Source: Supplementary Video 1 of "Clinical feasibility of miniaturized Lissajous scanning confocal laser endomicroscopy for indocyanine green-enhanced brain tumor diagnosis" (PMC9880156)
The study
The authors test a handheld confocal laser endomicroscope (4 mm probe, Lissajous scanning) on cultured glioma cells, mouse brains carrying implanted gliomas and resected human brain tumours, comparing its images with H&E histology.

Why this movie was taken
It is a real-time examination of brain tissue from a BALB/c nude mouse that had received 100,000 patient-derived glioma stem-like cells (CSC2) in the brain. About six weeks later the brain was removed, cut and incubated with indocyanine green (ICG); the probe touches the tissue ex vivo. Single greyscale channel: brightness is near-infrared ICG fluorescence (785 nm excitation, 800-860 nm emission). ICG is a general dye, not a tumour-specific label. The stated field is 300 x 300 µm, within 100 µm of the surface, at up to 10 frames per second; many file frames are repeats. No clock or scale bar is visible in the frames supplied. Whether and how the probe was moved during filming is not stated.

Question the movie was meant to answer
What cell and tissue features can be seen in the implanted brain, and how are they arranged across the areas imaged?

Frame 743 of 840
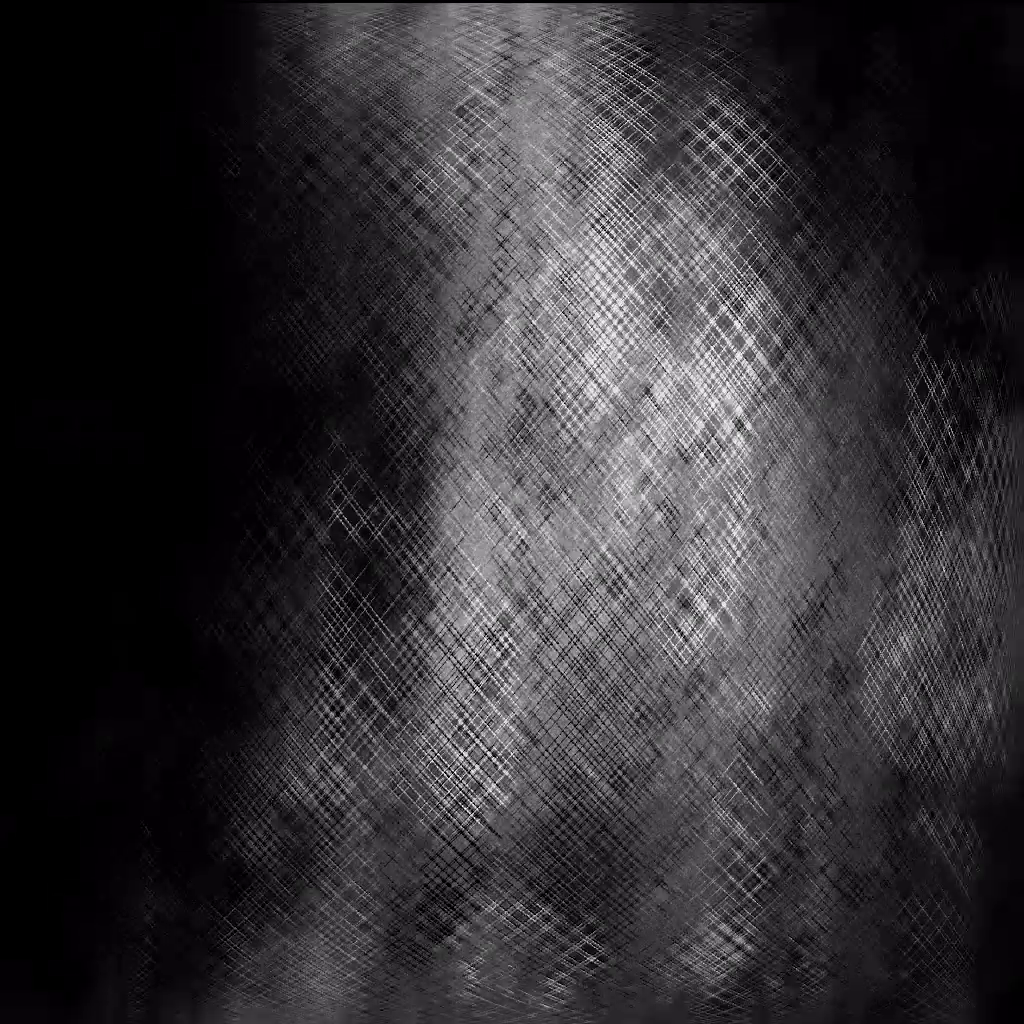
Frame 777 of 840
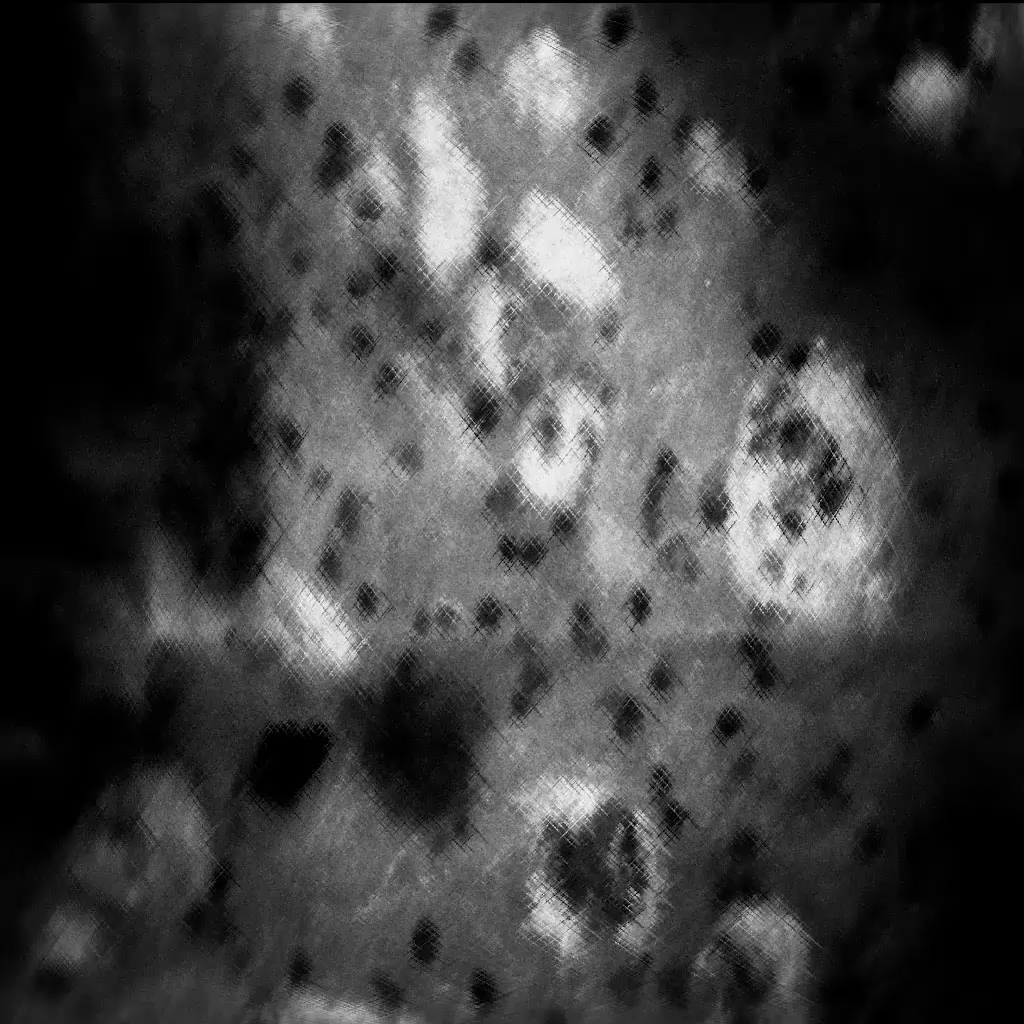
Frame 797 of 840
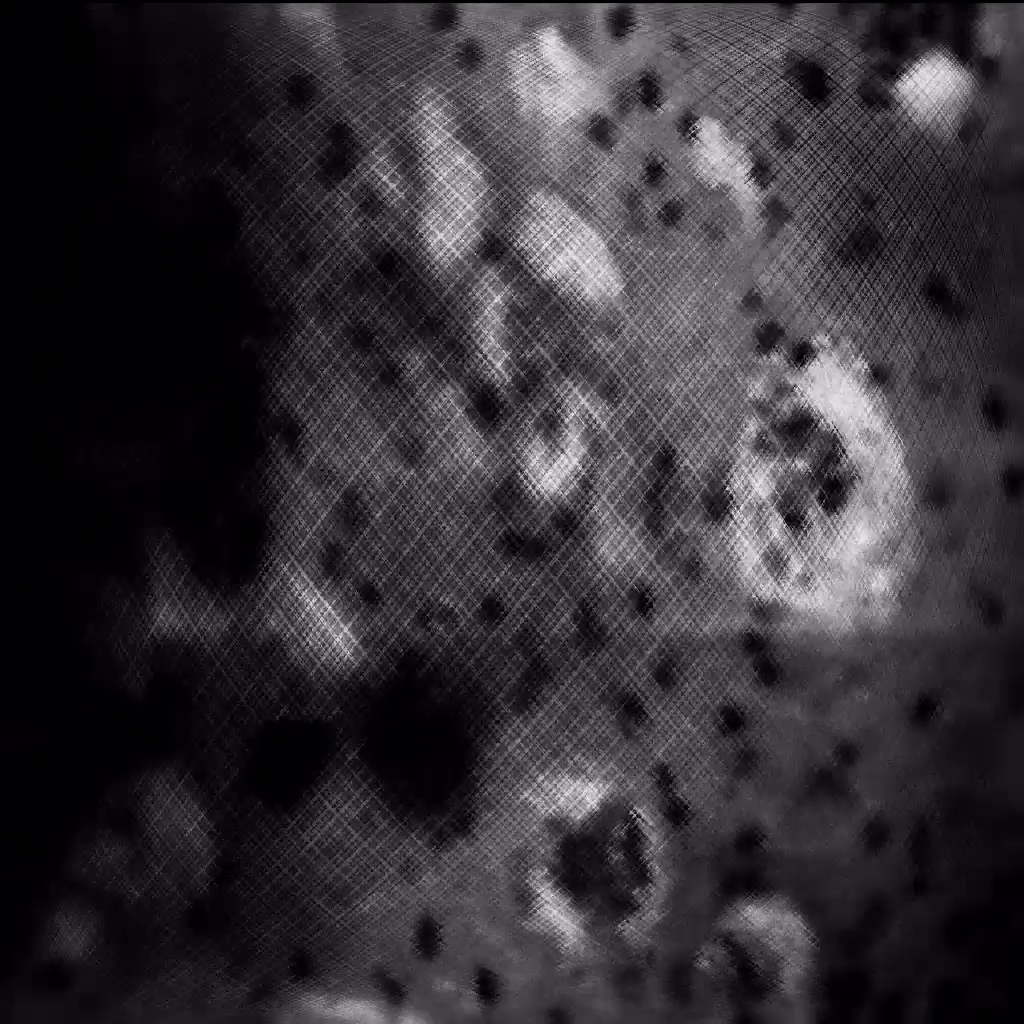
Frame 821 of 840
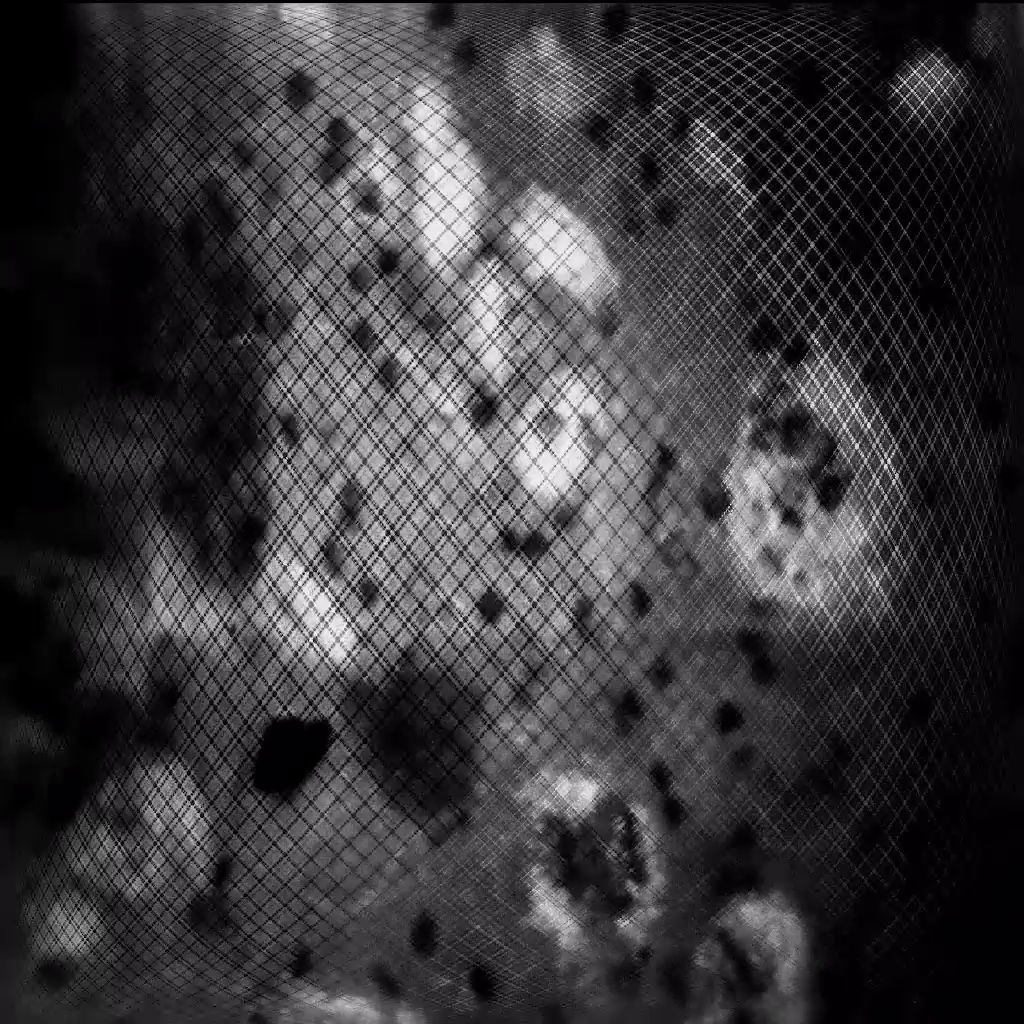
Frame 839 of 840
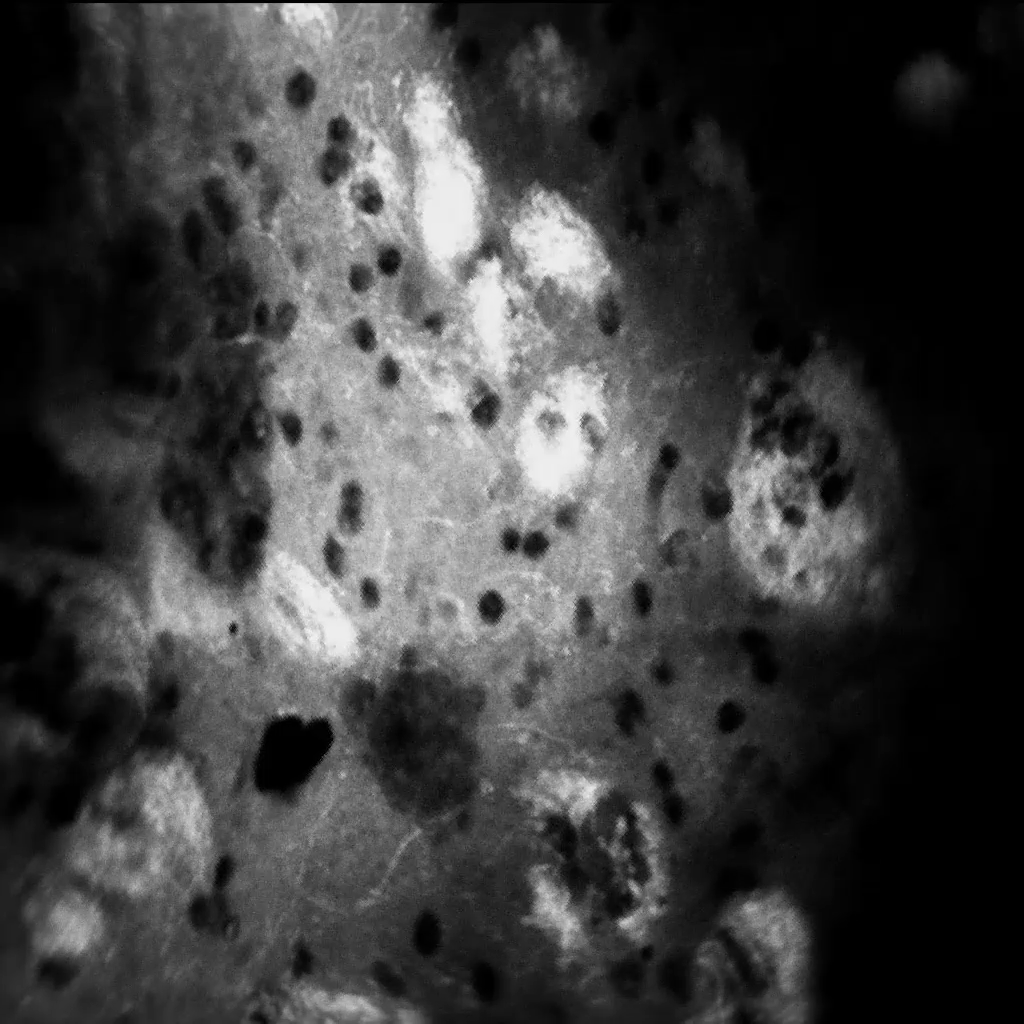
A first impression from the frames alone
Previously scanned tissue is brighter than its unscanned neighbour, the opposite of photobleaching. Seen: a straight step crosses cells and neuropil without following anatomy, travels with the tissue between stops and survives the contact swing. The notes place it at the limit of the field scanned from about 417 to 703, with the scanned side brighter. Established: concentrated or aggregated ICG self-quenches, and illumination normally bleaches it. Inference: scanning may disperse or unquench ICG, warm the tissue so that dye redistributes, or photochemically change binding. Local compression, drying or wiping by the probe is also possible. It matters because brightness comparisons in ICG endomicroscopy would then depend on scan history.

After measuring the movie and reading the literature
Scanning may leave a brighter square in brain
In one mouse brain slice soaked in the dye ICG, tissue inside the edge of a field the laser had just scanned was about half again as bright as tissue outside it; this was clear for one of two scanned fields, and whether the light itself caused it was not tested.

Three tests would settle this and none can be run here: the same tissue before scanning, laser-off contact, and graded exposure. What follows is one clear case with a location match.

The probe rests on one field until frame 703, then moves. The next stop shows a straight step through neuropil just above a black profile, brighter above. I mapped frame 703 onto frames 727, 777 and 839 by tissue texture (rms 1.5-3.6 px). The old field's bottom edge falls on the step, and its left edge on a bright right-angled corner. The step peaks 11-15 px, 3-4 um, outside the nominal edge and is 1.47-1.55 times brighter inside. It exceeds every signed null maximum in all three frames, although in an unsigned test 4.3% of positions in frame 777 were as large. It moves with the tissue, against detector memory or a display mask.

The other edges are weaker. The left edge of field 2 beats its null in one of three frames. The left edge of field 1 is visible as a thin line from about frame 415 but fails its nulls and is absent at 385-409, when it should be strongest. The bottom edge of field 1 also fails. So 1 of 2 scanned fields is clear. The dim-flank edge named by the first reader lies about 100 px inside the field and is something else.

In the two human tumour movies no imprint is visible; 5 of 22 edge tests passed, from 3 of 9 moves. Those tissues differ, so this neither repeats nor refutes the mouse result.

The paper's text, as far as read, does not mention the effect. Figure 3B, from another xenograft model, contains a bright rectangle corner with brightest margins. Lissajous scans dwell at their margins, so dose-dependent brightening would look like that; bleaching would not. The scan history of that specimen is unknown.

I put a light-history effect at about 75%. Its mechanism is untested. The tissue was stained at 0.5 mg/mL; ICG in solution is brightest near 8-30 ug/mL and quenches above, so light may relieve quenching. Heating, drying and changed binding remain open; wiping, a knife mark or a fold are less likely but not excluded.

Literature searches covered titles and abstracts. The nearest paper I opened, PMC10495419, supplies the quenching premise but, in the passages read, no scan-induced brightening. What is left as new is a field-shaped brightening in one mouse brain slice.

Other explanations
1. Light-driven but not dequenching (warming, drying, protein change, dye redistribution, new photoproduct or binding): about 35%, not separated from dequenching by any test here. 2. Wiping or compression by the probe: about 10%. For: contact varies strongly. Against: a 4 mm tip and a step at a 300 um field edge. 3. Knife mark, fold or anatomy: about 10%. For: pre-scan state unseen, other edges fail. Against: agrees with two perpendicular field edges. 4. Display lag, detector memory or normalisation: about 5%. Against: step moves with tissue about 165 px between 727 and 839. 5. Net photobleaching: wrong sign for the clear edge; partial bleaching could still act through dequenching.

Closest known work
PMC10495419 (opened, passages; nearest paper opened): ICG is brightest near 8-30 ug/mL and dims above that by quenching. Same dye and the premise for dequenching; it uses solutions and lymphatics, with no scan-induced brightening in the passages read. Left as new: a scan-field-shaped brightening in ICG-stained tissue, one field. Abstract openings only: PMC10460436 (self-assembling near-infrared cyanine with photo-oxidation-enhanced emission; engineered probe, not ICG in tissue), PMC11990451 (quenched ICG liposomes), PMC8433427 (Lissajous endomicroscope), PMC13597325 (ICG endomicroscopy of mouse glioma). None mentions an imprint in its opening; full texts unread.

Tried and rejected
In-place brightening: contact/tilt gradient, no evidence. Field-1 imprint as a second case: fails two nulls and absent at 385-409; not counted. Its fading during scan 2: first estimate 0.112 to 0.025 was partly trend; detrended it first rose to 1.18, ended at 0.60 against 0.81 for other contrast, and the lowest band changed only 0.322 to 0.274. Human movies: 5 of 22 tests pass with no visible line, not counted. Dim-flank edge: rejected. A check (SIFT unavailable), a check (stopped before its last tests and plot), a check (no output) and a check (error; straightness per column not measured) gave nothing or only part; straightness rests on the images.

